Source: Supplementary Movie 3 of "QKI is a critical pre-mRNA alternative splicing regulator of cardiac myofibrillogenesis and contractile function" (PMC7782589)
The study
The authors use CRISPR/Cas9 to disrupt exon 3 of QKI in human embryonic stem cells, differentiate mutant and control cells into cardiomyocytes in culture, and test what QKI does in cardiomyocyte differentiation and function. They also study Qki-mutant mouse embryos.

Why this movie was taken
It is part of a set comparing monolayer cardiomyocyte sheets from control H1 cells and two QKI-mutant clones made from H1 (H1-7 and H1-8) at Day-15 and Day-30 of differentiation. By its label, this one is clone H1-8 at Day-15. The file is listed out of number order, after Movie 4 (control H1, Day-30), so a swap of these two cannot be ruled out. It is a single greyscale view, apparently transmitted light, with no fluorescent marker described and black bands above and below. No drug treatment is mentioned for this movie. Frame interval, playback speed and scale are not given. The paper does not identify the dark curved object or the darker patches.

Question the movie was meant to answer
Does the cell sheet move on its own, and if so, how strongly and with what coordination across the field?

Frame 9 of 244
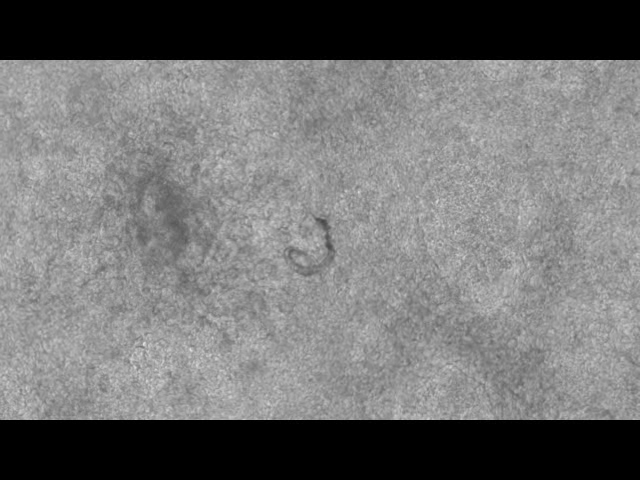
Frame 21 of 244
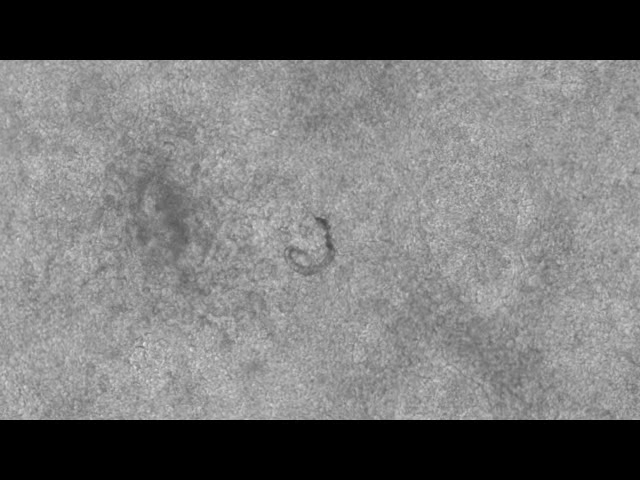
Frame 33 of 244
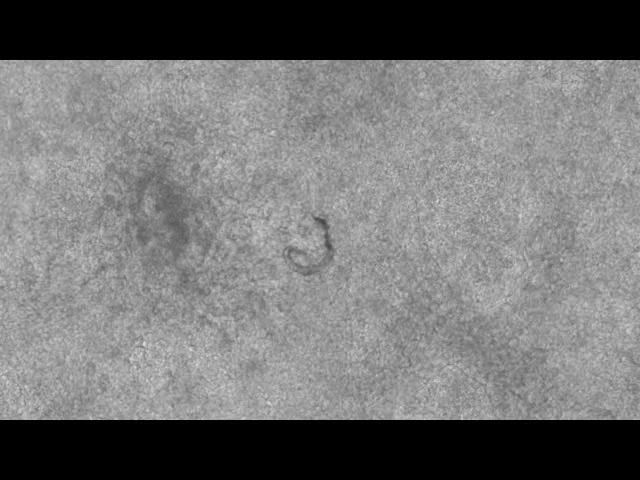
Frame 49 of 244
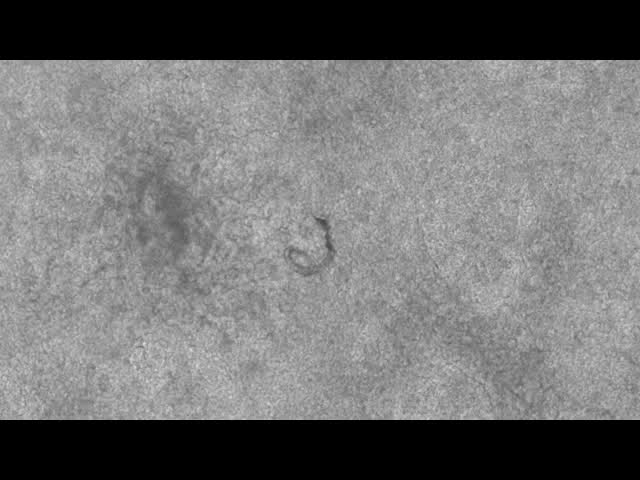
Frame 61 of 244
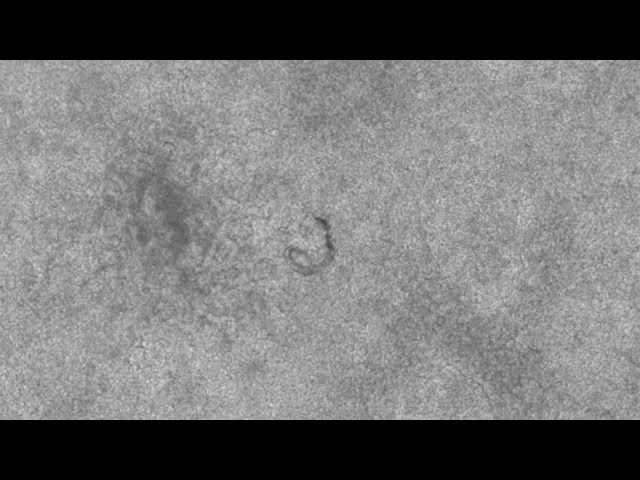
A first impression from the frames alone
Each beat has two mechanical phases, with an early brief twitch followed by a late sustained convergence in another direction. Seen (tracking): the strip twitches and springs most of the way back within a few frames while cells beyond the paler area stay drawn in. Total movement then rises a second time as tissue converges on the dark band and paler area, where local area falls by about 3-5%. The same order occurs in all the beats followed to release. Known: stem-cell cardiomyocyte cultures mix cells with different action-potential and twitch durations. Inference: a fixed mosaic of brief and long twitches, or delayed activation of one zone, may make late cells stretch neighbours that have already relaxed, so that force is lost internally. The strip's twitch could instead be a passive pull that ends when its source relaxes. The background describes no such two-phase pattern.

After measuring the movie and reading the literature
Heart-cell sheet contracts and lets go region by region
In one film of a QKI-mutant heart-cell sheet, each beat sweeps across the field and some regions let go before others, so the tissue moves twice in different directions; strongly beating sheets show double movement too, and multi-peaked beats are already described in ordinary stem-cell heart-cell layers.

What could not be tested comes first. There is no voltage, calcium, pacing or force recording, so the proposed cause and the loss of force are untested, and the H1 Day-15 control moved too far to track.

The observation holds in five of five fully covered beats of one sheet. Average displacement peaks near 1.3 px, dips to about 1.14 and rises to about 1.25 px, in a changed direction (cosine 0.27-0.54 in every beat). Compression repeats many frames, but its key frames fall at a different phase of each beat, and back-warping restores the rest image.

Shortening starts low in the field and at the lower left, then travels up and right. Tissue beside the dense patch is first pulled down, then redirected towards the dark band; late in the beat it is about 3% larger than at rest while band and paler-area margin are 3-5% smaller. The paler centre itself expands at first, and the early zones shorten more than the late ones, so the first reader's 'convergence' needs narrowing.

A travelling contraction through an elastic sheet of identical twitches already gives two humps and the measured change of direction. It does not explain everything: sites with the same onset stop shortening over an eight-frame range, and this map repeats between halves of the beats (rho 0.94). But the proposed mosaic of brief early and long late zones fails across the map: median duration is 13.1 frames at early sites and 13.0 at late ones. Uneven strength or adhesion would serve as well as uneven twitch duration.

The refuting test goes largely against a mutant-specific reading. Two humps occur in 9 of 9 cycles in H1 Day-30, 9 of 9 in the QKI5 rescue and 6 of 8 in H1-7 Day-15. Relative spread of duration here (0.22 of the period) lies within that of those three movies (0.18-0.29). Control tracking is poorer, and alternating beats from two sources could imitate the control humps.

The paper calls these sheets weak and asynchronous and plots lower contractility and longer excitation-contraction delay; no main figure viewed or supplementary caption read shows a within-beat sequence. Multi-peaked, regionally stable contraction in ordinary iPSC-cardiomyocyte layers on rigid dishes is published in PMC9299844, and disordered relaxation with suspected passive stretch in PMC7511828.

Verdict: real and repeatable in this sheet, and of a known kind. New is only its occurrence in one QKI-mutant field; no effect of QKI on it is shown.

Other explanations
(1) Delay alone with equal twitches in a uniform sheet (about 15%): explains two humps, direction change and equal median durations of early and late sites; against it, the 8-frame end-time range at matched onset, and upper early zone ending at about 15 when the model gives 20-21. (2) Duration mosaic without delay (about 5%): simulated cosine 0.70-0.87 v measured 0.42; onset visibly travels. (3) Uniform electrical activity with uneven strength or adhesion on a rigid dish, as in PMC9299844: not separable from the best explanation and may be the cause of the uneven end times. (4) Strip moved passively: largely right. The strip nearer the dense patch (75,50) never shortens (up to +1.4% stretch); (85,45) shortens by only about 1.5% early. (5) Codec, focus or drift artefact (under 3%): rejected.

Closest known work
Nearest: PMC9299844 (opened). hiPSC-cardiomyocyte monolayers on glass or plastic show multi-peaked contraction repeated beat to beat, with regional maps of peak number, start time and duration, despite identical action potentials; in its model strong cells shorten while weaker ones stretch, then reverse. Same: two or more peaks, stable regional differences, stretched neighbours. Differs: non-mutant lines, motion metric rather than signed strain, heterogeneity rather than a wave as cause. Left as new: only that one QKI-mutant sheet does this, with signed strain and a visible travelling onset. PMC7511828 (opened): in spontaneously beating hiPSC-CM sheets mechanical onset and relaxation order do not follow excitation; passive stretch suspected. PMC6895104 (opened): maps of contraction origin, propagation and synchrony. PMC10202634 (opened): QKI in adult mouse heart and rat myocytes; no sheet mechanics in the passages read.

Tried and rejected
Codec or key-frame origin. Tracking H1 Day-15: a 10 px synthetic shift was recovered as 2 px and fields were incoherent. A cherry-picked comparison of upper early zone v band (equal onset, ends 7.8 frames apart; 10.6-11.7 v 19.0-19.9 frames duration after elastic inversion) was widened to 416 sites: end times do vary at matched onset, but duration does not differ between early and late sites. Other pairs go against a simple mosaic: lower early zone 15.3 frames v margin 14.1 and band top 12.3. Delay-only, mosaic-only and combined models: none fits all regions. Swap of Movies 3 and 4: Movie 4 moves about 6 px, this one 1.4 px, in line with the labels, not proof. In H1 Day-30 and QKI5 rescue the humps are nearly opposite in direction (cosine -0.58 to -0.86) and troughs do not reach rest; alternating beats from two sources could do the same, so equivalence is likely, not proven. If so, the control duration values, which split or merge humps, are also uncertain.

